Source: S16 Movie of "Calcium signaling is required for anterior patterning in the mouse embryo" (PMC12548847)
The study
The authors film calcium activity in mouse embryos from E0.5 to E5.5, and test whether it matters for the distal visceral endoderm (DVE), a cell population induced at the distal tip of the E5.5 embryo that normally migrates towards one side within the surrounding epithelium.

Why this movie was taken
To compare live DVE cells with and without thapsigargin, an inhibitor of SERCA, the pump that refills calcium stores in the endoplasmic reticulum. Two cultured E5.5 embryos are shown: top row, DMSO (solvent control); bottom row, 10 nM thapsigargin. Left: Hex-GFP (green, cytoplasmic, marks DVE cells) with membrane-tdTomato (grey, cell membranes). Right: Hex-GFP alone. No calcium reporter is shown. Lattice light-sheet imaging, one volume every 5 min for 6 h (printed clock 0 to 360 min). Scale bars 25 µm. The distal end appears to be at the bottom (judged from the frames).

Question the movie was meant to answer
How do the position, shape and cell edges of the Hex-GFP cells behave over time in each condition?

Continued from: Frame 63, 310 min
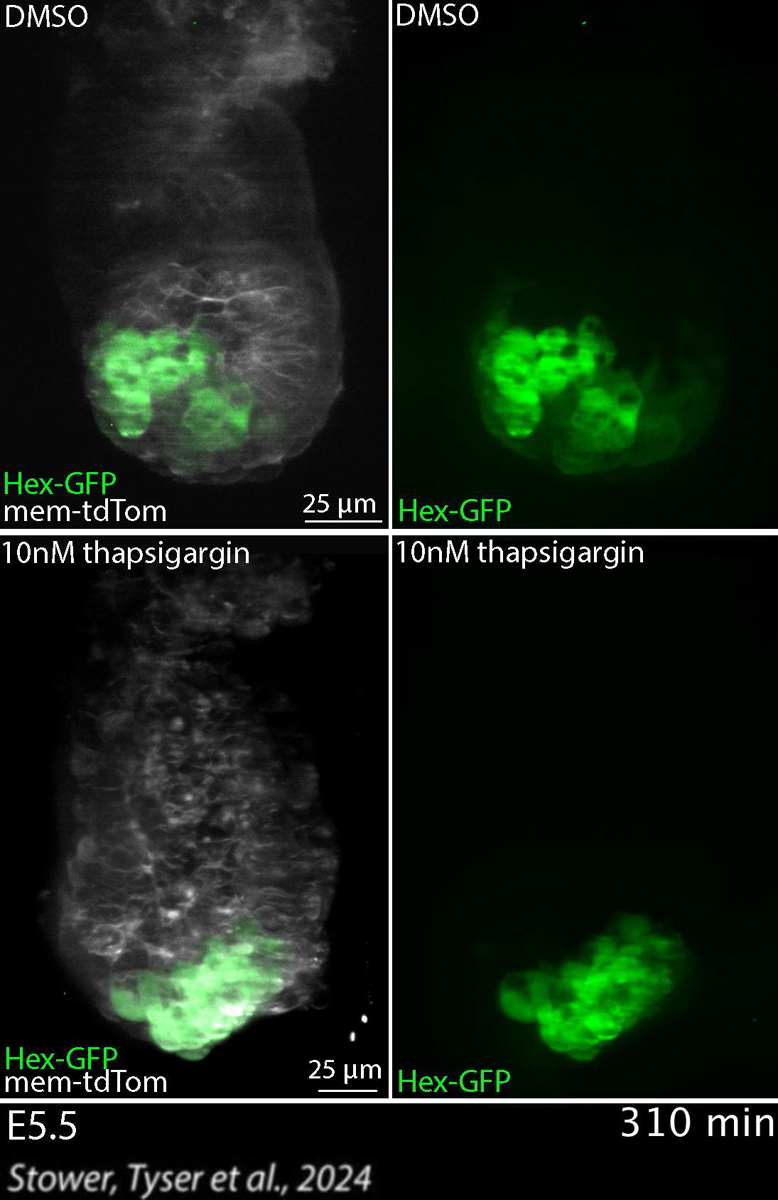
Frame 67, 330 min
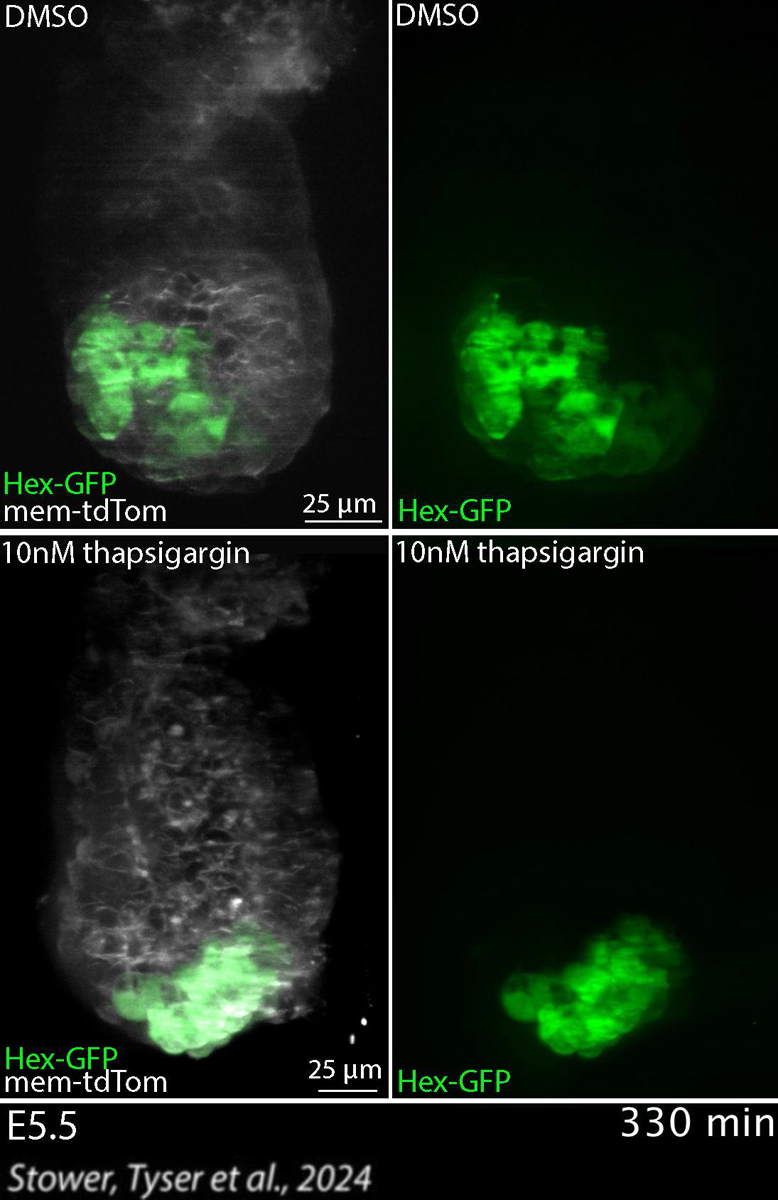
The control DVE cells on the flank push their proximal edge further up, led by a fine protrusion, while the treated cells stay put. The whole control embryo drifts about 5 µm sideways and its tip moves about 3 µm distally. Relative to its tip, the cluster's flank-side proximal edge rises by roughly 8–9 µm, and its distal edge there by only about 1–4 µm, depending on where that dim edge is drawn. The cells have probably stretched more than moved as bodies, although the centre of the group also rises by 3–4 µm, so this supports continued advance. By 330 min a thin process with bright specks extends from that leading edge, consistent with an actin-based protrusion probing the VE ahead. The thin-rimmed midline projection seen at 310 min becomes a spike at 315 min and is gone by about 320 min, leaving a ragged edge, so it was transient. The lagging cells change outline but remain behind a narrow cleft.

The dark gaps among the control's epiblast membranes persist, with more cell-like outlines around them, so slight rotation or tilt remains possible.

In thapsigargin, both lobes persist and no long process appears, extending the stable arrangement.

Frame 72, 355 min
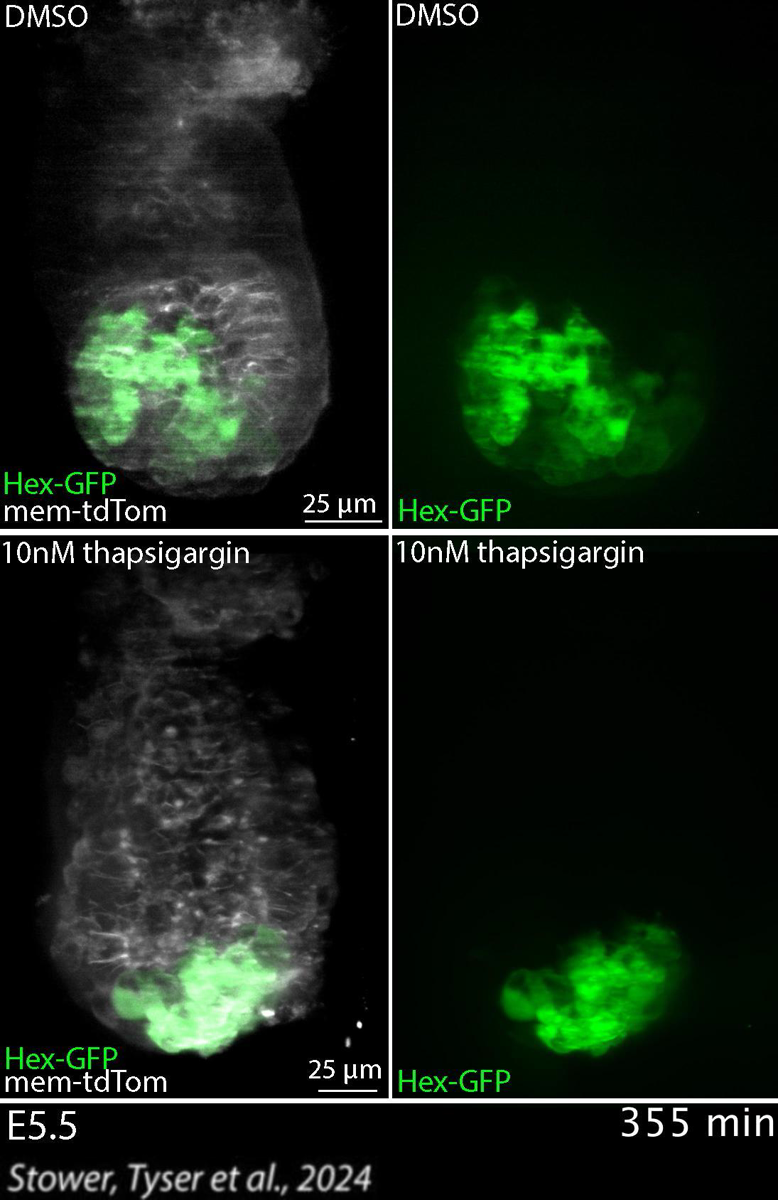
The control DVE cells send up a new proximal edge and regain contact with the lagging cells, without clear further advance of their cell bodies. The embryo tip barely moves, so the changes are mostly local. The speckled process at the flank retracts or leaves view by about 345 min, while the midline-side edge, flat until then, rises into an angular peak by roughly 5 µm, mostly in the last 10 min. The centre of the group hardly rises, so this again looks like cells extending and probing more than moving as bodies. The cleft to the lagging cells closes into a Hex-GFP bridge, which weakens my idea that they were being left behind. These contacts seem to open and re-form repeatedly, though overlap under slight rotation could look similar.

In thapsigargin, the separated lobe persists around clearer GFP-poor areas, probably vacuoles. The opposite shoulder loses its smooth, blunt outline from about 335 min and by 350–355 min is ragged, with tiny points, so fine edge activity is returning there without a long process. The group stays anchored at the tip. The contrast in this interval is therefore between a reshaping control front and a treated group that changes only at its fine edges; one embryo each cannot show that SERCA inhibition caused it.

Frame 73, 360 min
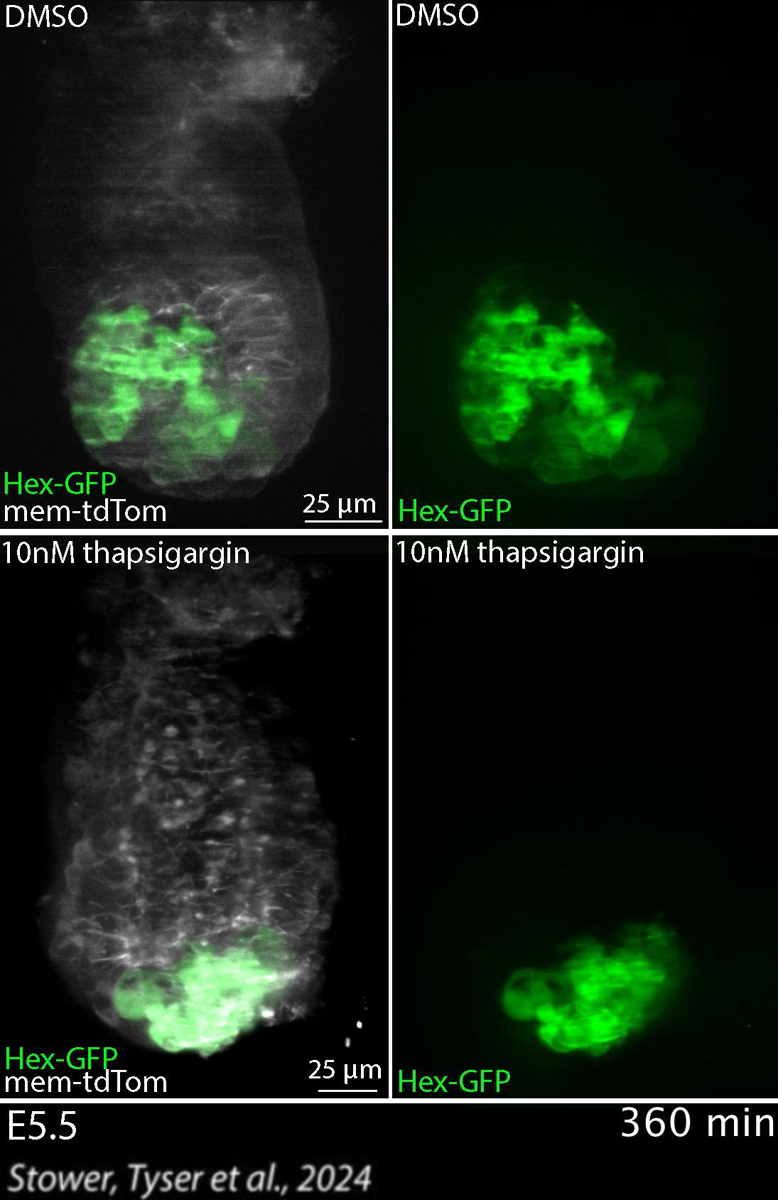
The control DVE cells keep the arrangement they had reached five minutes earlier, with only their edges still adjusting. The midline-side peak keeps its height and ends in a sharper point with a small speck beyond it, probably a fine protrusion. The Hex-GFP bridge to the lagging cells holds, and the bright cluster's distal lobe becomes narrower and more angular without the group clearly rising. No further cell-body advance is visible.

In thapsigargin, the separated shoulder lobe rounds up slightly beside its GFP-poor area, probably a vacuole. The opposite shoulder keeps a ragged edge with one tiny point, and the group stays anchored at the distal tip with no long process.

The recording therefore ends with control cells spread up one flank, jagged and still joined to cells near the tip. The treated cells form one tilted mass that reaches a similar height at one shoulder, because the group was tall from the start, but has not left the tip. Low-dose SERCA inhibition may limit the coupling of protrusion to movement, but the treated cells did extend long processes earlier and still form small points. Possible control rotation and single embryos leave cause unproven.

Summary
At E5.5, DVE cells sit within the visceral endoderm over the distal epiblast. Other work shows that they migrate proximally to one side and position anterior signalling. Both groups start at the distal tip.

The control cells first remodel edges and contacts. From about 90–135 min the group's centre moves off the midline toward one flank, by about 11 µm at 225 min and 15–18 µm after 310 min. Proximal spreading comes mainly in the second half. Measured from the embryo tip, the front stays near 45 µm until 200 min, then reaches roughly 53 µm at 310 min and 64 µm at 360 min. The bright cluster's rear rises by only about 5 µm after 225 min, so cells also stretch. The embryo itself lengthens by about 20 µm in this view, but the front also closes on the epiblast–extraembryonic boundary, by roughly 15 µm after 180 min, so the spreading is not just the tip moving away. Dimmer cells remain near the tip, and a link to them opens and re-forms.

The treated cells extend a broad long process by 75–90 min, with a second slender one beside it. The first collapses between 90 and 100 min; the second lasts until 175 min. Blunt lobes follow. Between about 180 and 225 min the group tilts up toward one shoulder as the embryo's outline flattens there, but its rear stays at the tip through 360 min and its centre shows no net rise.

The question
The movie answers this partly. For position, control cells shift to one flank and spread up it (225, 310 and 360 min), while treated cells stay anchored at the tip, although their shoulder reaches about 60 µm, as it did at the start. For shape, control cells become spread and angular; treated cells stay one mass with a separate rounded lobe (310 and 360 min). For edges, control cells repeatedly form and lose points and fine processes. Treated cells make two long processes (75–90 min), are smoother than controls at about 160–260 min, and show only tiny points late (350–360 min). Thapsigargin therefore did not abolish protrusion; later protrusion or its coupling to movement may be impaired. Possible rotation or tilt of both embryos, single embryos and the absence of a calcium readout prevent a causal conclusion. Hex-GFP also brightens over the movie, about twofold in the control and 1.5-fold in the treated embryo, so faint edges become easier to see.

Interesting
1. The treated processes extend and disappear without moving the cell bodies. They last about one and two hours, within the 1–2.5 h reported for wild-type DVE protrusions (PMC2914637), so their loss is not itself a defect; the missing step is advance. Perhaps adhesion or rear release fails. I am confident of the event, but not of its cause. Imaging F-actin, adhesion and calcium together in replicate embryos, followed by drug washout, would test this.

2. Brighter Hex-GFP control cells occupy the advancing flank, while dimmer cells lag (225–360 min). Reporter level might mark different DVE states, but depth and viewing angle also change brightness, so confidence is low to moderate. Tracking single cells in 3D with a uniform nuclear marker, then staining for Cer1 and Lefty1, would test the link.

3. The treated embryo's membrane pattern seems to become coarser, with bright rounded bodies proximal to the DVE (310 and 360 min). These could be dying cells, membrane vesicles or altered VE vacuoles, and might indicate wider drug stress. Confidence is low because the membrane signal there also brightens more than twofold and the imaged plane may differ. Cleaved caspase-3 and ER-stress markers, compared with DMSO, would test for toxicity.

